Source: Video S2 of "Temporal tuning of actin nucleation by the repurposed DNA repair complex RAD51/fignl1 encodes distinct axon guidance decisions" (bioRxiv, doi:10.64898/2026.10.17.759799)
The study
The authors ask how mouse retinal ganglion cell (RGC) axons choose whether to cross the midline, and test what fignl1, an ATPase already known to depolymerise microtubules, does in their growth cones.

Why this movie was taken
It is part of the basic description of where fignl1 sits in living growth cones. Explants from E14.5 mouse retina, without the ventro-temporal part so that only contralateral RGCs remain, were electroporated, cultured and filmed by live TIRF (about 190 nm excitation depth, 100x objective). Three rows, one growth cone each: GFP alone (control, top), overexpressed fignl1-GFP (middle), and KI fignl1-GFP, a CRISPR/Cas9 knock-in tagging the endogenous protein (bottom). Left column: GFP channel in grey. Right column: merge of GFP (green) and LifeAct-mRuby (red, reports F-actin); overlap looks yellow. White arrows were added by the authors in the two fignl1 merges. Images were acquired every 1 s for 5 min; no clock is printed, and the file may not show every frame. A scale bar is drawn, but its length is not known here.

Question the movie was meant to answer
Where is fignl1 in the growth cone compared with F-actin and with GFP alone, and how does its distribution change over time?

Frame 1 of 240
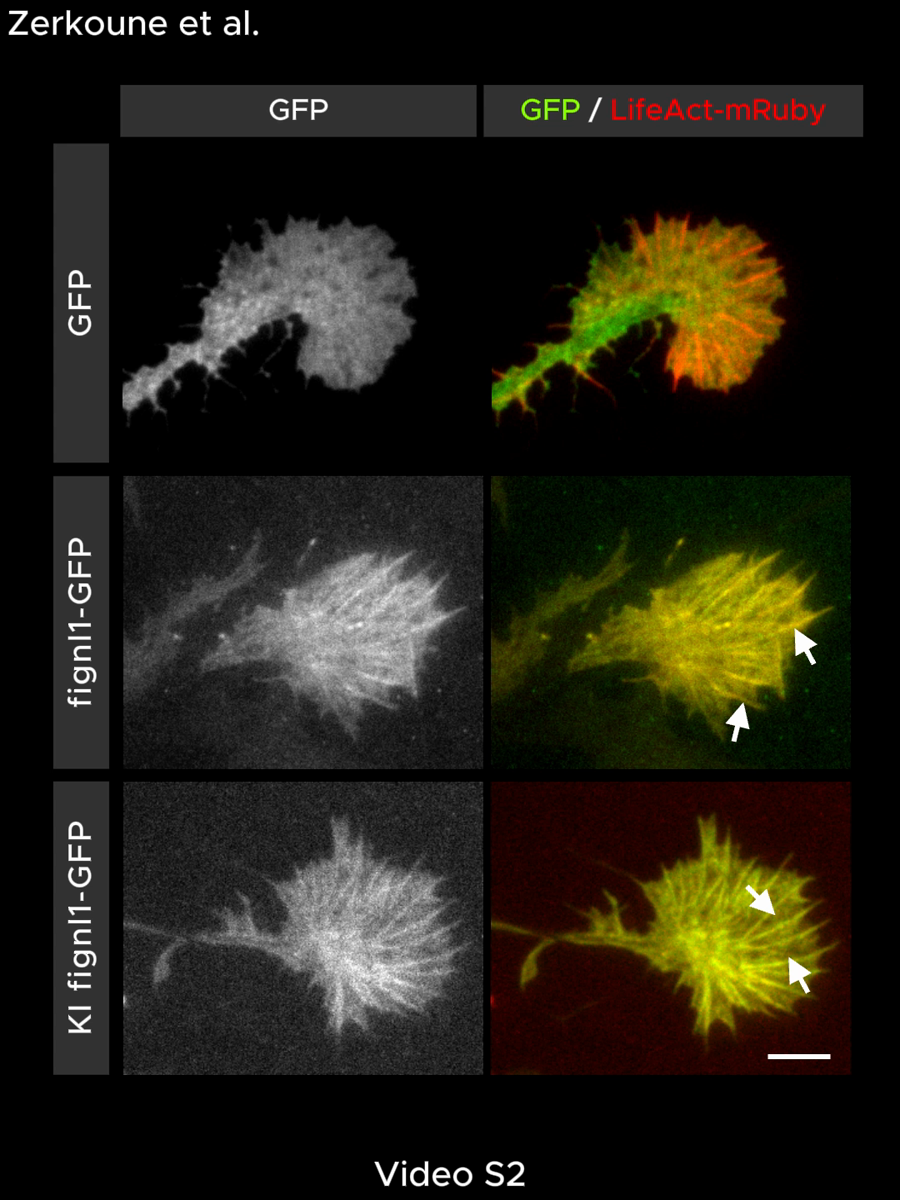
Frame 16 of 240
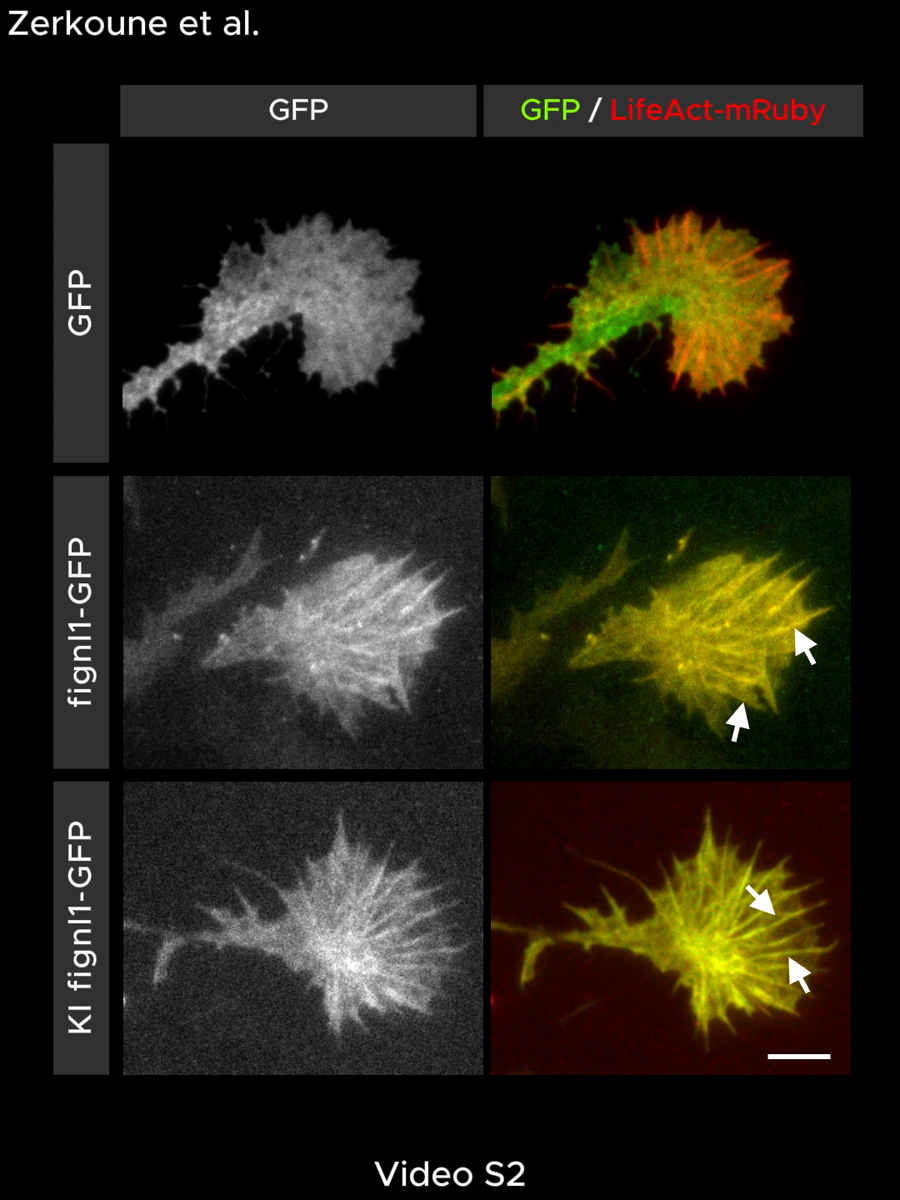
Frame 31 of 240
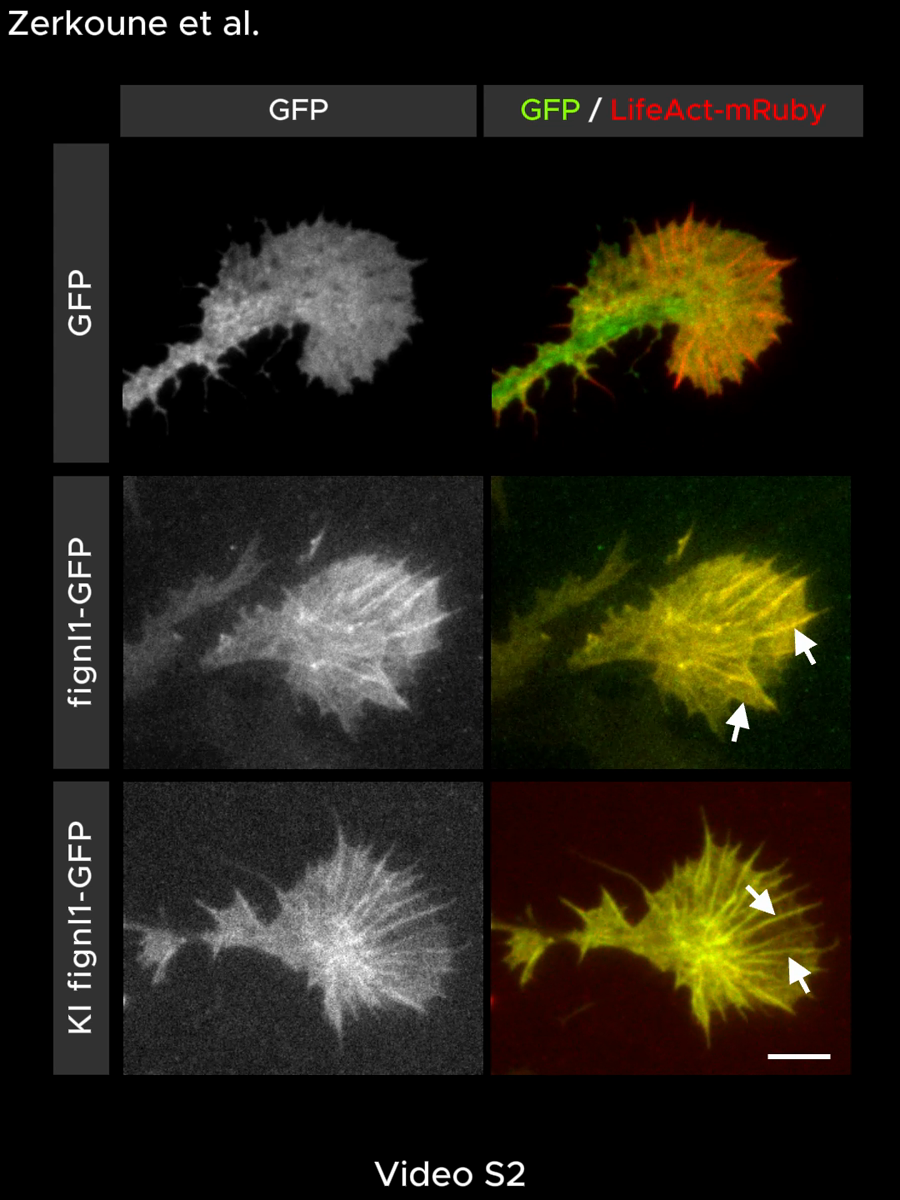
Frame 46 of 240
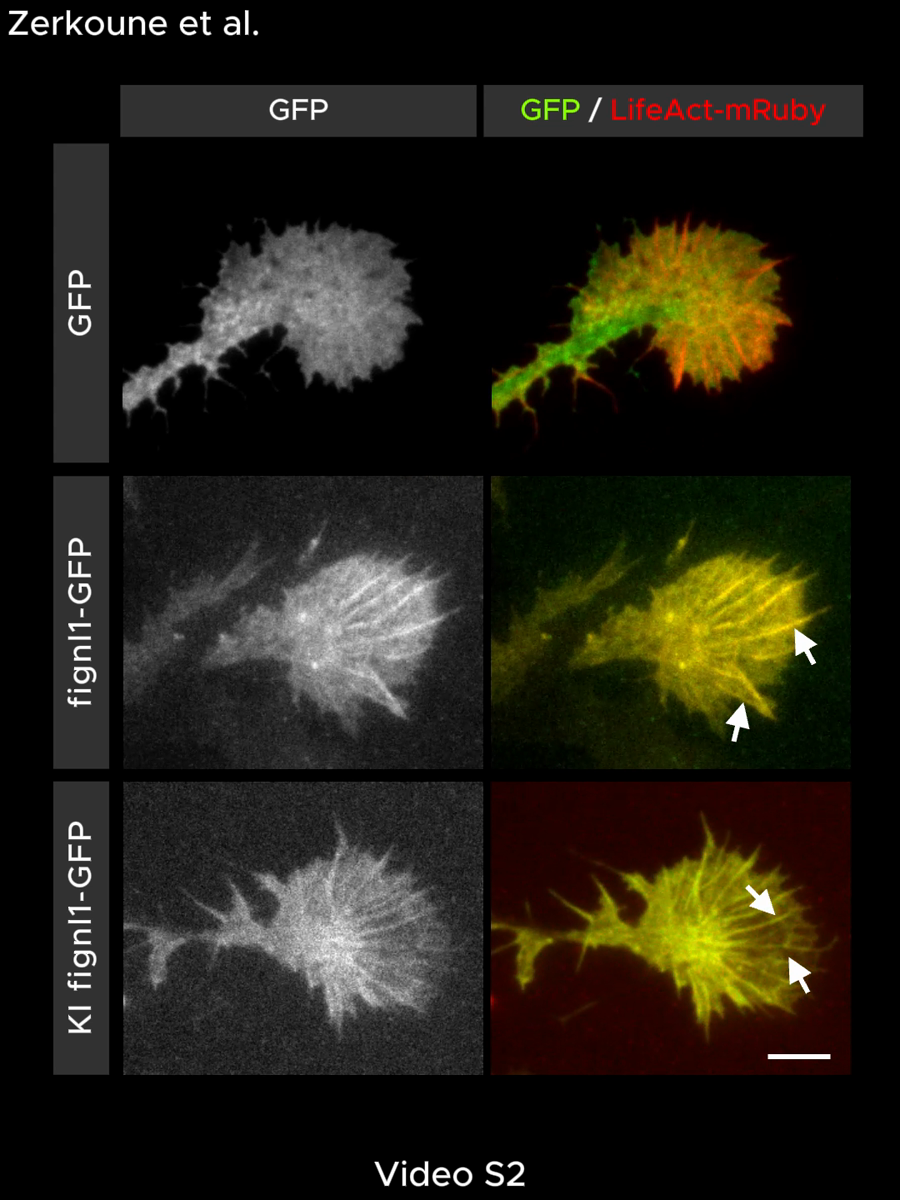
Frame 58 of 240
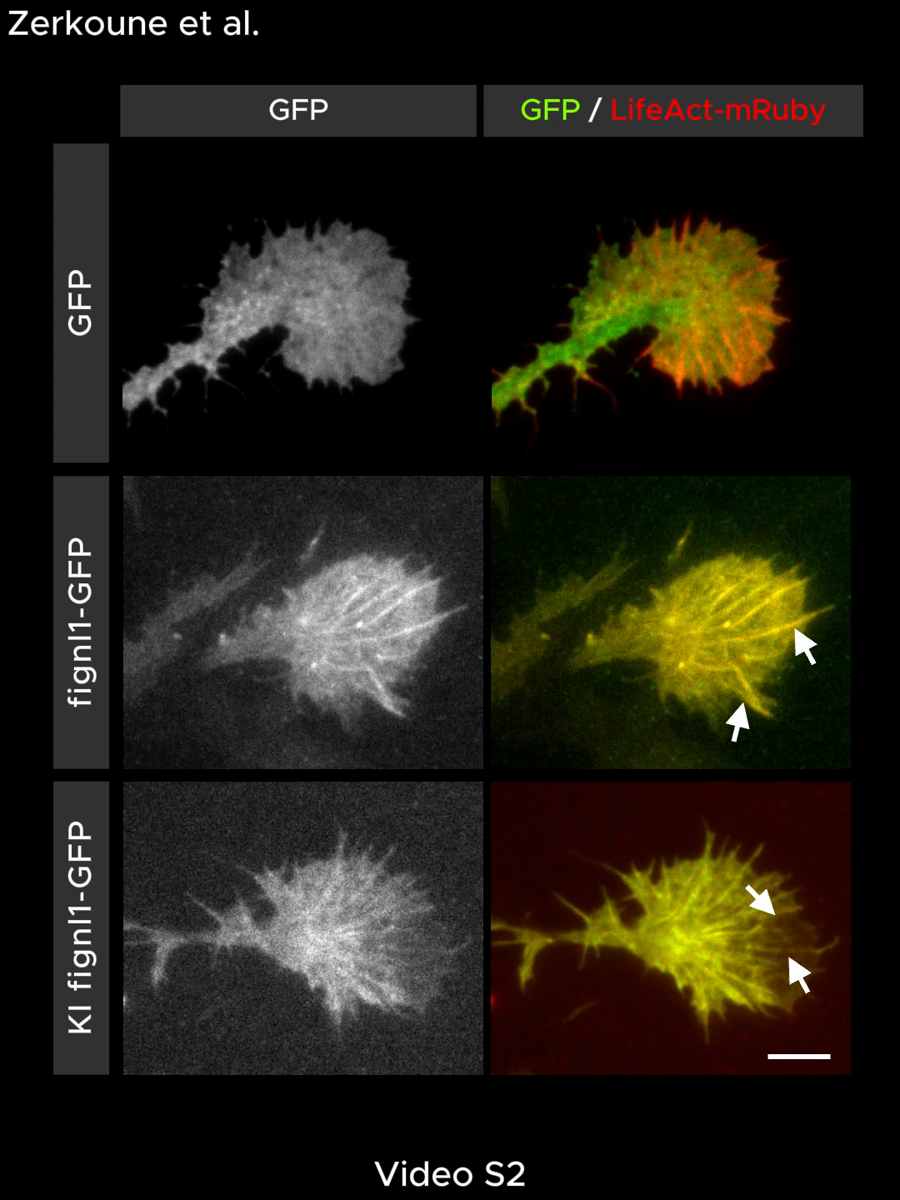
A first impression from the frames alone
A microtubule-depolymerising ATPase is laid out on, and carried by, the F-actin scaffold, also at endogenous expression. Frames: fignl1-GFP forms radial ribs that enter filopodia. It follows LifeAct closely (notes: correlation about 0.9, against about 0.5 for free GFP), and rib features move toward the core at the same speed in both channels. Free GFP shows no ribs, and most of its texture stays still while control LifeAct streams past. Known: retrograde flow also drags microtubules that run along filopodial bundles. Inference: fignl1 is held by the actin network, directly, through a linker, or through microtubules coupled to it. The knock-in makes an overexpression artefact less likely.

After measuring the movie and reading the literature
Microtubule enzyme image matches actin almost perfectly
In 2 of 2 nerve growth cones the tagged enzyme fignl1 lies along and moves with actin bundles, as the authors report, but its image is so nearly a scaled copy of the actin image that colour leakage cannot be ruled out from this movie alone.

The deciding test, a LifeAct-only cell filmed at the same settings, is not available, so this movie cannot by itself separate true fignl1 on actin from colour leakage.

A growth cone fans F-actin into radial bundles that flow back towards its core. The first reader noticed that fignl1, known for dismantling microtubules, is laid out on these bundles and travels with them. In this movie that is seen in 2 of 2 fignl1 cones and not in the one free-GFP cone. The file is one 30-image clip shown four times.

With the separate grey GFP panel, fine structure correlates with LifeAct at 0.94 (overexpressed) and 0.88 (knock-in), against 0.45 for free GFP and about zero for shifted images. Features step inward equally in both channels over the first two images. My shift measure gave only one pixel in the control, for actin as well as GFP, so the reader's 'actin streams past still GFP' rests instead on persistence: GFP texture keeps 0.76 of its self-correlation after 25 images, its actin 0.21.

Two things were missed. The knock-in merge has its colours swapped, the reverse of Figure 2B; the conclusion survives. And the match is almost too good: a straight line from LifeAct explains 99% of the GFP field in both fignl1 rows, and 94-97% inside the cone against 6% in the control. Only 1-5% of GFP variance is persistent and independent of actin, and that may be illumination. Either fignl1 loads actin in strict proportion, or LifeAct-mRuby leaks into a dim GFP channel. The knock-in is dim, so it helps less than the first reader thought; the bright GFP control cannot exclude a small leak (inference).

Evidence outside the movie makes leakage less likely: flat green in split-reporter negatives, largely lost ribs in RAD51-binding mutants (though some filopodia remain positive), and a green-only centre in another knock-in cone. Within it, the neighbouring neurite sits slightly off the line and the knock-in slope drifts. Settings may differ between figures.

The biology is the authors' own: co-localisation, equal retrograde speed, inferred link and F-actin co-pelleting are in Figure 2B-F, with RAD51 as proposed anchor. For these two cones I put actin attachment at about 69%, material leakage at 24%, microtubule drag, untested, at 3%. What is left as new is practical: correct the video's colours and show a LifeAct-only cell at identical settings.

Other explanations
1. LifeAct-mRuby leaking into a dim, stretched GFP channel contributes materially to the ribs in these two cones: about 24%. For: near-constant ratio in core, shaft and filopodia and a similar one in a neighbouring neurite; GFP panels noisier than LifeAct; control GFP is bright, so a small leak there would be hidden (inference). Against: neighbouring neurite is a little below the line (59.7 vs 64.7); KI slope drifts 0.84 to 0.77, not expected for pure leakage but possibly from a changing background; splitFAST negatives have a flat green channel under LifeAct peaks of about 3000-5500 A.U. (Fig 6E; settings may differ, HiLo mode by Methods); dRBD and F304E/A307E largely lack ribs (one F304E peak coincides, and roughly a third of dRBD filopodia still score positive); the KI cone in Fig 2D has a green-only centre. The persistent residual looks broad in OE (top against bottom) and could be uneven illumination, so it is weak evidence of separate fignl1 signal.
2. fignl1 on microtubules dragged along filopodial bundles: about 3%. Needs microtubules on every rib with no excess in the shaft; the ratio is flat. Not directly tested.
3. Codec or merge artefact: about 2%. Luma sharing gives R-G noise correlation of 0.92-0.95 within a merge, but I used the separate grey panel and the control went through the same encoding.
4. Membrane or TIRF-height effects: about 2%. Free GFP correlates 0.45 with LifeAct, so some shared thickness exists, but not enough for the 0.88-0.94.

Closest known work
Nearest: the source preprint (opened) states and plots the same finding; left as new are only the colour swap in the KI merge and the near-affine match of the two channels in 2 of 2 cones. PMC5216413, Rad51 in Netrin-1 signalling (opened, passages): Rad51 moves distally in axons and restrains filopodia; same idea of a non-nuclear Rad51 role, but no fignl1 or actin binding in the passages read. PMC9294387, spastin review (opened, passages): treats spastin, katanin and fidgetin as microtubule enzymes; actin appears only as parallel RhoA regulation. Abstracts only: PMC4837332 fidgetin and PMC8262307 fidgetin-like 2 (axon growth via microtubules); PMC9016625 and PMC5537610 (actin bundles, drebrin/EB3 coupling). The zebrafish fignl1 motor-axon paper cited by the authors was not found by search.

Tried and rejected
Using merge red as LifeAct in the KI row: rejected, colours are swapped. Absolute speeds: rejected, the interval between the 30 images is not certain. Radial shift as proof that control LifeAct streams past GFP: failed, 1 px in both channels. Lag asymmetry as proof of sequential acquisition: partly a half-pixel panel offset, not used. Bleaching: KI cone means fall in both channels (153.7 to 147.9, 152.1 to 140.7, including display offset), but frame-to-frame changes correlate only 0.06, and in OE 0.50, so it does not decide. Other movies: no fluorescent growth cones in the two opened.

